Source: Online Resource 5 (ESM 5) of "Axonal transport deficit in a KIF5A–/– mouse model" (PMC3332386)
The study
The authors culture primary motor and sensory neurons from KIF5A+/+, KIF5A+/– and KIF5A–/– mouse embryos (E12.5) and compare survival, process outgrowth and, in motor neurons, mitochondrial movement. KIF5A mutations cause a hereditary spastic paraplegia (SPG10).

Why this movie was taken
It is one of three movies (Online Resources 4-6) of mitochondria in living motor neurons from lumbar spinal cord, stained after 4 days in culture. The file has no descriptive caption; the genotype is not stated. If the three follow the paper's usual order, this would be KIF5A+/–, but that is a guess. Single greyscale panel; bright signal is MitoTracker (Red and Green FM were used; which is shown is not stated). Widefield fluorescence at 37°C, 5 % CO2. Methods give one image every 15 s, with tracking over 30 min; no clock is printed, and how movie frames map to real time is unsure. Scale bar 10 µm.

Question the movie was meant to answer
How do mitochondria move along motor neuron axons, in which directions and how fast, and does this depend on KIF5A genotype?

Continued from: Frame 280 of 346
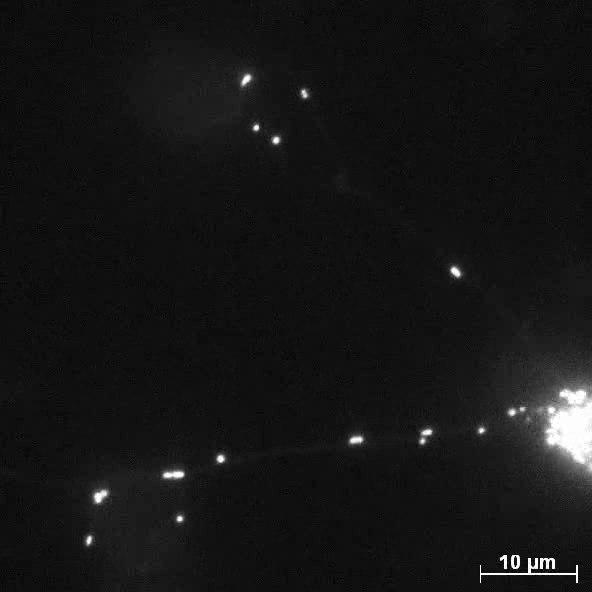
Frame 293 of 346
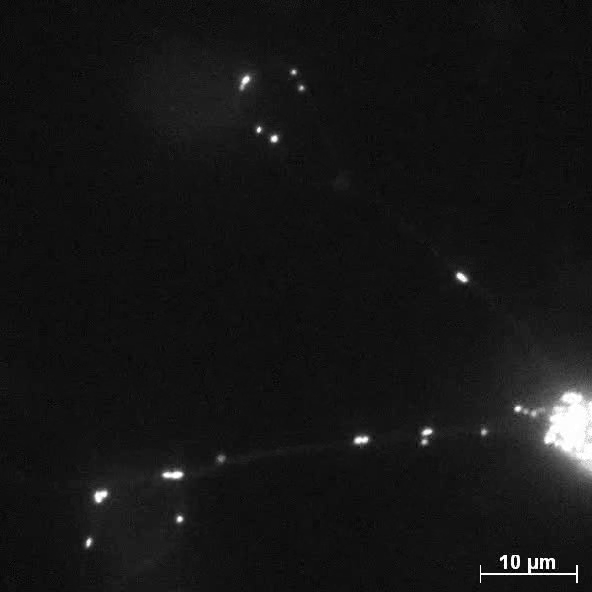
Dynein-type return continues near the soma, but slows to short steps. At the first of two image changes, the compact cluster in the oblique process moves most of a further 0.7-0.9 µm inward, and the outermost mitochondrion at the base of the main process retreats about 0.7 µm. The short rod midway edges about 0.5 µm somaward, while the side-by-side pair and distal rods barely move, so common drift does not explain these shifts. Three spots then resolve behind that retreating mitochondrion, through dispersal or focus, so new export is unproven.

On the looped ending, the two-lobed pair separates at the first change: one dot runs about 2 µm farther along the loop and its partner follows by about 1 µm, confirming contact rather than fusion. Two other dots later draw closer.

Two dots in the main process dim within a single exposure while neighbours stay bright; the outer one loses more than half its signal. Its outline does not broaden, as it would on leaving focus, so that mitochondrion probably lost dye, for example by depolarising if the dye is MitoTracker Red, which accumulates with membrane potential (PMC10917768). Genotype stays open.

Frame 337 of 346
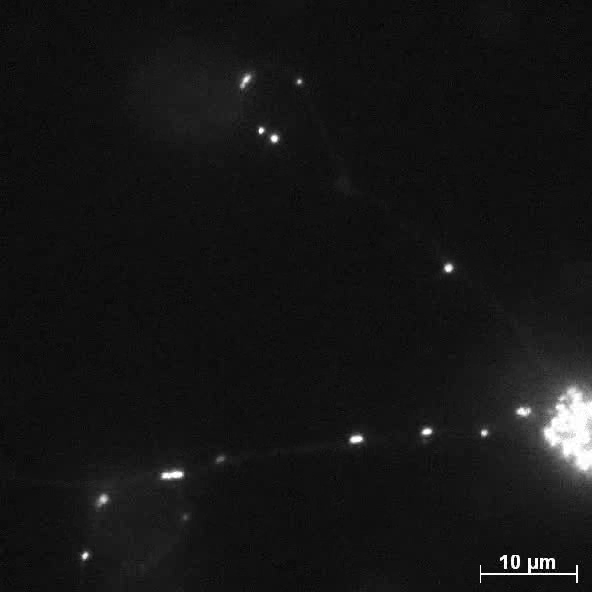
Outward transport now regains ground in both processes. The compact cluster in the oblique process halts its return, then reverses about 1.7 µm outward, about half of it in one late step, and rounds up. Its inward trip was therefore not committed to the soma, which suggests that it carries both dynein and kinesin. The midway rod also edges about 0.5 µm outward, late. In the outermost part of the main process, a short rod slips back about 1 µm, moves nearly 2 µm toward the bent mitochondrion, then retreats over 2 µm.

At the base of the main process, the spots slip slightly somaward and stay bunched, stretching and closing without net export. On the looped ending, one of two dots disappears at the first change; it may have joined its companion or left focus.

More mitochondria now fade one by one. A side-by-side partner almost vanishes and a distal dot loses two thirds of its signal in one exposure; neither recovers or broadens, nor does the outer dot that dimmed earlier, while neighbours stay bright. Loss of potential or dye in single mitochondria, perhaps from light stress, is likelier than focus. The bent mitochondrion dims, shows two lobes and brightens again, and the dot nearer the soma recovers, so some dimming is reversible. Genotype stays open.

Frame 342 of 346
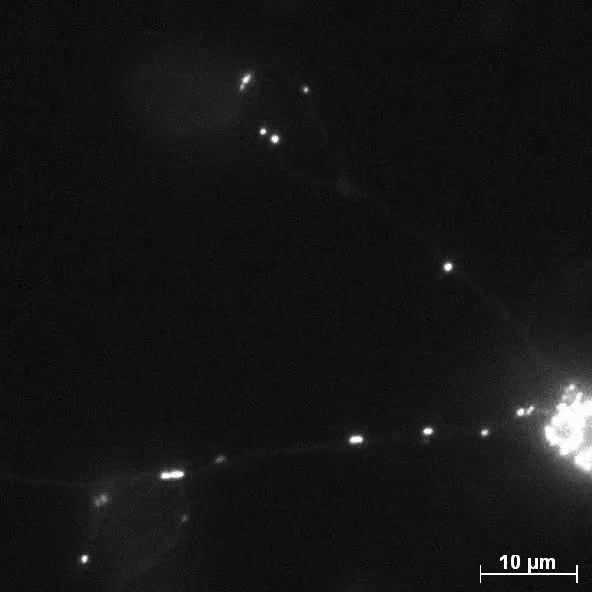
The oblique process probably returns a mitochondrion toward the base of its loop: at the only image change, the lone dot there shifts about 1 µm somaward along a faint strand, while the nearby pair and distal rod barely move. This fits dynein if microtubules are plus-end-out. That strand and a second one from the pair both trace to the same faint swelling at the loop's base. Mitochondria have also travelled past the far end, so the ending is best read as a closed loop on a branch point. The compact cluster has paused after its outward reversal.

At the base of the main process, the bunched spots resolve into a dot and a short oblique rod without net export, favouring separate organelles in contact. Farther out, the bent mitochondrion dims and shows two lobes again, as it did before it last brightened, which argues against new fission; a brief fall in potential or a small focus shift would fit better. The soma's mitochondria and faint strands sharpen at the same time, so refocusing may contribute. Genotype stays open.

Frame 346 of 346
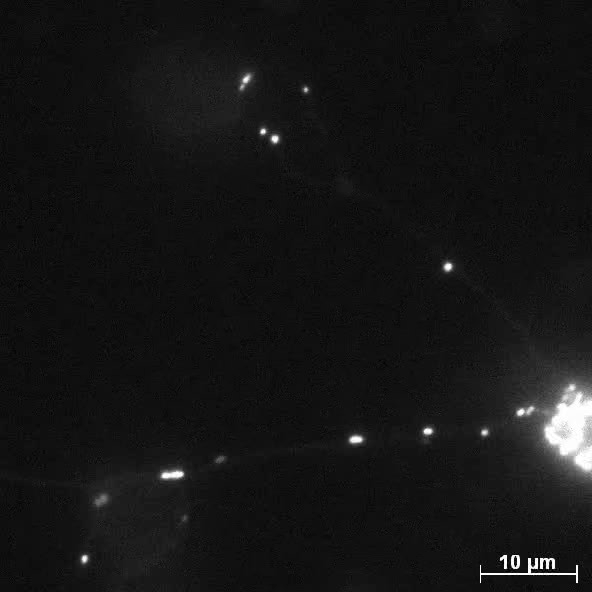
No mitochondrion moves, divides or fuses in these last frames. The two organelles at the base of the main process stay separate, the compact cluster holds the position it reached after its outward reversal, and the pair and lone dot on the two limbs of the loop keep their places. Everything is still at once, so this is most likely the final exposure held on screen. It cannot show whether the cluster or the lone dot has docked.

The main process's faint strand runs on past its distal rod toward the edge of view, while the bent mitochondrion and distal dots lie off it, around a faint rounded area. They may therefore sit in a side branch, a spread region or a neighbouring cell, which makes the dynein-type return I inferred there uncertain.

Across the movie, this neuron ran, paused and reversed mitochondria in both directions. Some motor activity of each polarity therefore persists, but one cell without reliable timing cannot reveal its KIF5A genotype.

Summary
This motor neuron keeps most of its mitochondria in the soma and supplies two processes with a sparse, partly mobile set. Other work suggests that kinesin-1 drives outward runs and dynein return, if microtubules are plus-end-out. Times are movie frames: the file holds only 72 distinct images, mostly for 4-5 frames each (the third for twelve), spanning about 18 min at 15 s per image, or 25 s per image if they fill 30 min.

By frame 4, mitochondria moved both ways within one process, and one rod's halves left in opposite directions. Between frames 4 and 40 a rod probably ran out along the oblique process, round its looped ending and back to the compact cluster. The soma seemed to send mitochondria into the oblique process around frame 49, then withdrew them by frame 69. By frame 93 a long-paused mitochondrion probably restarted inward, and by frame 126 the main process received an exported pair. Traffic then continued mainly at the distal ends until 193, and near-soma return prevailed from 236 to 293. By 337 the compact cluster had reversed outward. Most mitochondria were paused at any moment; apparent whole-cell arrests (frames 4-15, 342-346) are held images.

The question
Partly answered. Mitochondria move in both directions, in short runs separated by pauses and reversals, within the same process (frames 4, 35, 93). The compact cluster (236-337) and the midway rod (16-21) each reversed, suggesting that one organelle can use both motor types.

Speed is not secured. The largest single jumps, about 6-9 µm (frames 16, 35, 40, 112, 141), would average about 0.4-0.6 µm/s at 15 s per image or 0.2-0.4 µm/s at 25 s, but identities between images and the interval are uncertain.

KIF5A dependence is not answered: genotype is unstated, one cell gives no comparison, and which process is the axon is unproven. Outward runs could use KIF5A, KIF5B or KIF5C.

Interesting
1. The oblique process ends in a loop that mitochondria travel around, so an organelle can come back toward the soma without reversing. Sure of the loop, moderately sure of the round trip, because one image hides the rod. Test: image plus-end comets with mitochondria at shorter intervals.

2. The compact cluster stayed put until after frame 236, moved inward, then reversed. Long stillness may be a pause or reversible tethering rather than permanent docking. Moderately sure. Test: image syntaphilin with mitochondria, or delete syntaphilin and measure pause lengths.

3. Mitochondria often met, overlapped and separated again (frames 58-69, 126-165, 280-293). Fusion may be rare or brief here; in fly motor axons stationary and moving mitochondria fuse and divide regularly, about 0.05 events per mitochondrion per minute (PMC4705540). Sure of the separations, unsure about fusion. Test: photoactivate a matrix GFP in one partner and look for content transfer.

4. From frame 289, single mitochondria lost half or more of their signal in one image and stayed dim without broadening, beside bright neighbours. This suggests individual depolarisation or dye loss, perhaps from light stress, more than focus. Moderately sure of dye loss, unsure of the cause. Mean apparent length also fell from about 1.7 to 1.4 µm, but mostly by frame 110, as end-to-end rods came apart, so late fission is not supported. Test: vary light dose and add a potential-independent matrix label.

